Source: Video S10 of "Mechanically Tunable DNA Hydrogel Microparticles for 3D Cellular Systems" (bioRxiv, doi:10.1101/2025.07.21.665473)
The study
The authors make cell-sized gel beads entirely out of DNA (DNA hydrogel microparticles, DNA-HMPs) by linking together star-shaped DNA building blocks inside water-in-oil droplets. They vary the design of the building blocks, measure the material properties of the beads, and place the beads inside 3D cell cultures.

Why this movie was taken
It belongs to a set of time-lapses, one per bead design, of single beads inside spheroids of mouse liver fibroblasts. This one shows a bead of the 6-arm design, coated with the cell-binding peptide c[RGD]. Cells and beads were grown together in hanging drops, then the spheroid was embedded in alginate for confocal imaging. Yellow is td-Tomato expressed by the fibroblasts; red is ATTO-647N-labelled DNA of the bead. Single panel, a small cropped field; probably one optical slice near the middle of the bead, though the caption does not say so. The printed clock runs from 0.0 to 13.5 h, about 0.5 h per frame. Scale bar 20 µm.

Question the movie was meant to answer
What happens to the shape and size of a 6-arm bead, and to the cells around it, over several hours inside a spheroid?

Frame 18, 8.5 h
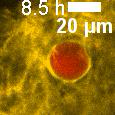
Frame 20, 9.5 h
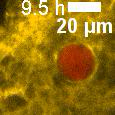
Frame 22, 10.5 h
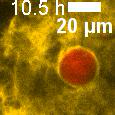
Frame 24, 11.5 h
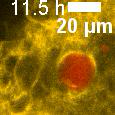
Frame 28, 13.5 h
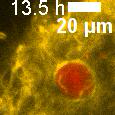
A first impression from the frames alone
Fibroblast edges appear to press clefts into the six-arm gel late in the movie. Seen: at 12.0 h the ATTO-DNA outline has a bite nearly 2 µm deep. At 12.5 h a td-Tomato line runs inside the leading flank, with DNA signal down by about half along it and DNA continuing outside it. Lines remain inside the outline at 13.0 and 13.5 h. Inference: a sheet-like cell edge displaces or cuts the gel, as a blade would, instead of compressing the whole bead. This would be local invasion of a nominally stiff DNA network with almost no change in overall diameter, a response that size or aspect ratio alone would miss.

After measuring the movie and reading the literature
Cell edges inside the stiffest DNA beads
Thin fibroblast edges appear inside the outline of one stiff DNA gel bead, but a single compressed slice cannot show whether they cut it or lie over it; in a z-stack of the same design, 1 of 10 beads has a real notch holding a cell edge.

First, what cannot be tested: whether the cell edges in this movie enter the gel. That needs the z-slices of this bead, which the authors recorded but the movie does not contain.

Seen. In one 22 µm six-arm bead, bright td-Tomato lines lie well inside the outline at 12.5-13.5 h, in full-resolution luma and three to six times stronger than anything in the first 4 h. Figure 4B shows such lines at 11.0 and 13.5 h. They are not only late: lines appear at 5.5, 8.0 and 11.0-11.5 h, and a 1.8 µm bite at 8.0 h exceeds the 1.4 µm bite at 12.0 h. The DNA gap is weak. Colour is coded in blocks of about 10 µm, and across the 12.5 h line DNA falls without recovering beyond it.

The nearest test is the z-stack of the same design, Video S6. In 9 of 10 beads the equator carries no such line, and in 8 of those 9 lines of this strength first appear 4-7 µm away. Processes on the caps press shallow grooves, with DNA intact about 4 µm further in. This favours a process on the cap of the S10 bead, cut slightly off centre, and the late sections are indeed smaller. Several measurements speak against it. The size change implies only 2-3.5 µm, and at matched size just 5 of 30 S6 slices score as high. Size and line strength are weakly related once time is removed (r=-0.23). The line is as bright as the rim, and the authors say they chose the equator.

The tenth S6 bead keeps the first reader's idea alive. It has a 5.7 µm notch through its middle slices with a cell edge inside and DNA on the far side. That shows cell material within a six-arm bead in 1 of 10, in one spheroid at one time. Whether the cell made the notch or filled a defect is unknown. The flexible six-arm bead in S9 stretched but showed no clear interior line in the frames viewed.

I put an overlying or shallow-groove process at about 50% and a real cleft at about 40%. Cutting like a blade, forces and digestion are untested.

The paper reports invasion only for six-arm flexible beads (seen in S5) and describes six-arm deformation as minimal. No figure in its supplement shows spheroids. The published text adds tractions but, in word searches, no invasion. What is left as new is small: a known process in a neighbouring bead design.

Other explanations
1. A real cleft with a cell edge in the gel body (about 40%, raised after the matched-size test). For: S6 bead 10 (1 of 10) scores 1.14 at its equator and up to 1.73 within 2 µm, with a 5.7 µm concavity, a td-Tomato edge in the notch and DNA outside it; DNA ratio 0.58-0.80 from z63 to z78. Against: 9 of 10 S6 beads lack one at the equator; no DNA recovery outside the S10 line. Bead 10 is a single time point: the notch could be a formation defect later filled by a cell.
2. Codec blocks making the DNA bite and gap (about 10% as the whole DNA story). For: measured block steps. It cannot explain the lines, which are in luma and in Figure 4B at 11.0 and 13.5 h.
3. Overlying cell with no groove at all: part of the leading 50%. S6 top bands fade over 3-5 µm above intact DNA, but bead 7 shows that grooves also occur.
4. Optical shadow of tissue dimming DNA: possible in S10, untested. Unlikely for S6 bead 7, whose dip lies at the process and is absent in planes nearer z1.
5. Digestion or blade-like cutting: no test available.

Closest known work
Nearest: the source preprint itself (10.1101/2025.07.21.665473, opened), Video S5 caption: fibroblasts invade 6-arm flexible beads. Same cells and process; the design differs. Left as new: 1 of 10 non-flexible 6-arm beads with a notch holding a cell edge, and lines in S10 of unknown depth.
PMC13327248 (opened; published version): adds 3D segmentation at 0 and 9 h and higher inferred traction on 6-arm beads; no hits for invad, protrusion, infiltrat, penetrat or cleft in the text; its supplement was not seen.
PMC6946705 (opened): macrophages press spots about 1 µm wide and pits about 250 and 700 nm deep in 0.3 kPa hydrogel particles. Same: subcellular indentation of a bead. Differs: phagocytes, softer gel, no spheroid.
PMC6329783 (opened): soft gauges in spheroids, whole-bead deformation.
PMC8585483 (abstract only): actin 'teeth' on phagocytic targets.

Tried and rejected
S9 outline concavity rejected: the bead overlaps the scale bar; its one high score (0.85, frame 14) has no line in the image, only the bar beside the bead. Pixel-level unmixing of DNA in S10 rejected: block-coded chroma. 'A smaller section explains the lines' was tested twice and not upheld as proof: detrended r=-0.23 (raw Spearman -0.50), and 5 of 30 matched-size S6 slices. My first wording that all S6 equators are free of lines was wrong: bead 10 is not.

